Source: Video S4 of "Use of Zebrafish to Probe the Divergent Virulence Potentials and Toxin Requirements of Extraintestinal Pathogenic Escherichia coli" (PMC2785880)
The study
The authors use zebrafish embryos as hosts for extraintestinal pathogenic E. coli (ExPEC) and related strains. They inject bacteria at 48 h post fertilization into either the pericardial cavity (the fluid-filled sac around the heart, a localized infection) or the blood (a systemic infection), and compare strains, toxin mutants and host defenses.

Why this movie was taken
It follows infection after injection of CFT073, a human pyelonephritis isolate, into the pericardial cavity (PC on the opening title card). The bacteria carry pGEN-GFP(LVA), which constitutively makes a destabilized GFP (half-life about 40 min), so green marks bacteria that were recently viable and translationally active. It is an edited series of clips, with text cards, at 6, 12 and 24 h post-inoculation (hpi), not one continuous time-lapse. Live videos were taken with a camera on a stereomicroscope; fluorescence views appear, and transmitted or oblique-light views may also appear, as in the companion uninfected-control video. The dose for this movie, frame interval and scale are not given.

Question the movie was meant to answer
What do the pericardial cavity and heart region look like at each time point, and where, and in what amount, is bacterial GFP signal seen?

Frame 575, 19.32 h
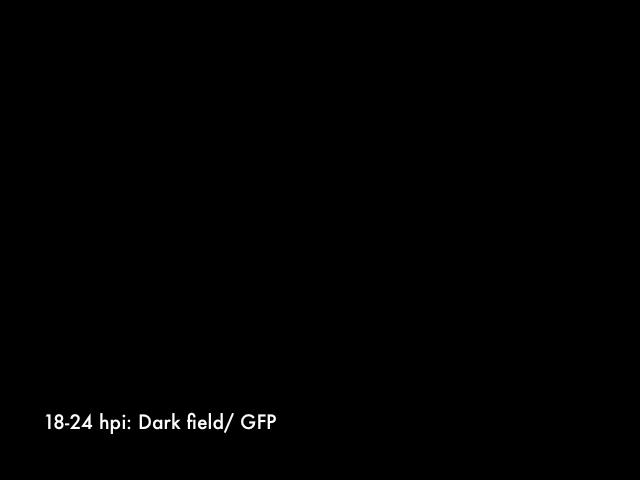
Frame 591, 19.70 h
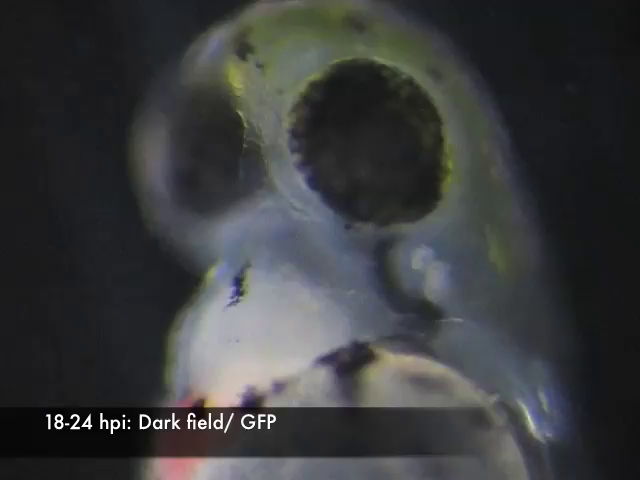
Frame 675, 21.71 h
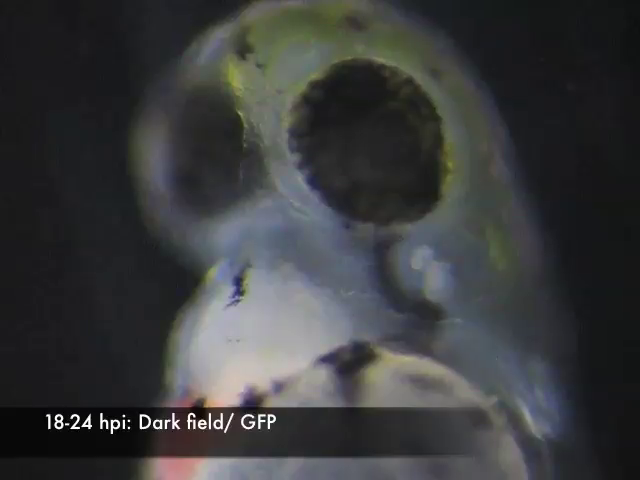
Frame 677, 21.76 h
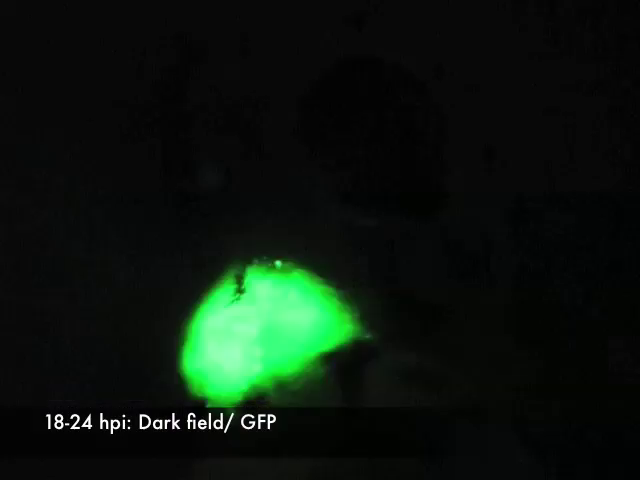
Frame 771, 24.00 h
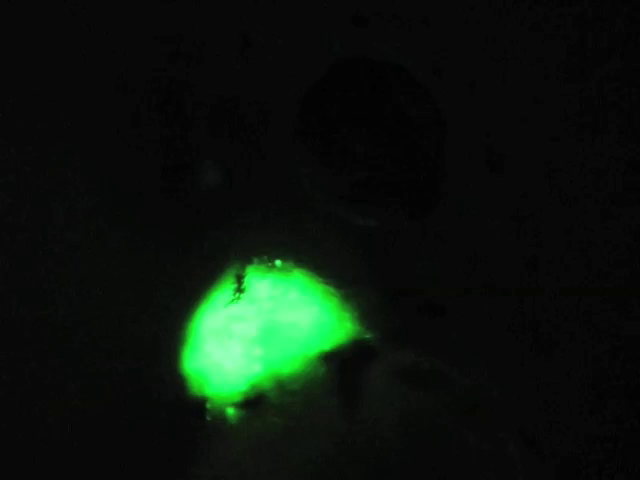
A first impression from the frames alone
Heart pumping and stirring can no longer be detected once CFT073 packs the sac. At 0-6 and 12 hpi, blood tint and bacteria-poor gaps alternate once every 15-16 frames. In the 18-24 hpi clip neither rhythm is found over stretches long enough for five to six beats. The notes put the remaining GFP variation at 2% or less, and the strong blood patch at the front of the yolk stays constant. Loss in both dark field and GFP suggests a stopped or very weak heart with blood held upstream. Toxin injury, inflammation, compression by sac contents or oxygen and nutrient depletion are possible causes. Opaque fluid and near-saturated GFP could hide weak beating.

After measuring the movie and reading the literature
No heartbeat visible once bacteria fill heart sac
In one late clip of a lethal E. coli infection, the heart rhythm that was clear at 6 and 12 hours cannot be measured, most likely because the zebrafish embryo is dead or its heart has stopped, which is how the paper itself defines death, although the cloudy sac could hide a weak beat.

The tests that would settle the interpretation cannot be run: no trunk vessels or heart reporter are shown in the late fish, and nothing corrects for its opaque sac. One test came out against the first reader. The steady blood patch at the yolk front is not evidence of a stopped heart, because that region shows no clear beat at 6 or 12 hpi either. Similar red patches appear in Video S6 embryos whose hearts beat.

The loss of rhythm itself is real. In 4 of 4 earlier clips the sac varies every 14.5-16 frames, in dark field and in GFP. In the one late dark-field clip the sac (0.51 grey levels) is no more rhythmic than the eye (0.60), against 4.24 at 6 hpi and 1.86 at 12 hpi. A beat added at a quarter of the 6 hpi strength would have been seen; one at 10-15% would be marginal. This says what is visible at the surface, not what happens behind cloudy fluid. The late GFP clip cannot help: 62% of sac pixels are clipped, and its faint 14-frame rim signal is mostly a shift of the whole sac.

In other movies, all 6 clips of uninfected, 12 hpi blood-infected or sick embryos retain a beat. The single late CFT073 blood-infected clip has none although its sac is clear. So late loss of rhythm occurs without a packed sac, in one clip, by another route.

The best inference, about 80%, is death or cardiac arrest. The paper defines death as absent heartbeat and blood flow, and cites this video for bacteria filling the cavity and rarely spreading until the host has died. Medium and high pericardial doses leave few or no survivors by 18-24 hpi, and every CFT073 pericardial titre plotted at 24 hpi comes from a dead embryo. Against this, about a third survive a low dose, and the dose in the movie is unknown. A hidden beat remains at about 18%: from 6 to 12 hpi the dark-field signal more than halved while GFP modulation stayed strong.

Seen: rhythm present, then not detectable. Inferred: arrest. Untested: its cause, whether blood is held upstream, whether heart failure precedes death of the embryo, and whether the clips show one fish. Hemolysin alone is unlikely from the paper's own deletion data.

The nearest opened papers use the same death criterion. Only the measured trace and its limit are new, so this is the study's own endpoint on film.

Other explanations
1. Weak or ordinary beat hidden by opaque contents, about 18%. For: dark-field signal fell while GFP modulation did not between 6 and 12 hpi; green is clipped late; injection does not model veiling. Against: S5 loses rhythm in a clear sac; high lethality by this time.
2. Compression, clipping or shake alone creating the loss, about 2%. Against: late dark field is not clipped (maximum 212) and the codec did not hide beats in 10 other clips.
3. Packing or compression as the cause: untested. S5 shows only that a packed sac is not required in blood infection (1 clip).
4. Hemolysin as sole cause: not tested by the movie. Source Fig 3C: pericardial CFT073 delta-hlyA survives better at 12 hpi but dies as much or more by 18-24 hpi.
5. Different embryos at each time point: cannot be excluded, so loss within one fish is not proved.

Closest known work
PMC2785880 (source, opened): same experiment; absent heartbeat is its death score. New here: only the rhythm trace and detection limit.
PMC4894679 (opened): ExPEC in zebrafish blood; death is no heart contraction or flow; heart rate measured at 6 hpi (tachycardia). Differs in route and time.
PMC5264452 (opened): E. coli O78 in zebrafish blood, same death definition, all dead between 12 and 18 hpi. Differs in strain and route.
PMC5727113 (abstract only): uropathogenic E. coli vesicles disturb cardiomyocyte calcium rhythm; a possible mechanism, not tested here.

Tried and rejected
- Steady red patch as evidence of arrest: withdrawn, no clear beat there in the 6 or 12 hpi clips either.
- Late GFP 14-frame rhythm as a weak beat: most of the rim signal is rigid shift. Red and blue channels (0.71, 0.96) were weaker, rim-like or scattered, and not separately motion-corrected, so a tiny beat is not fully excluded.
- Late dark-field 13-frame rhythm as heart recoil: rigid over the fish and larger than in the 6 hpi fish.
- Split-half coherence: 0.81 at 14 frames in late green, 0.97 in the 12 hpi control, but neighbouring periods also swing widely, so not used.
- S6 APEC01 and edema eyes also show peaks near 14-16 frames (0.85, 1.33), below the heart peaks at 17.5 and 17.9 (1.98, 2.35).
- Motion script failed once, replaced by a check.
- Searches found no paper on arrest in a bacteria-packed pericardial cavity; the search is limited to titles and abstracts.

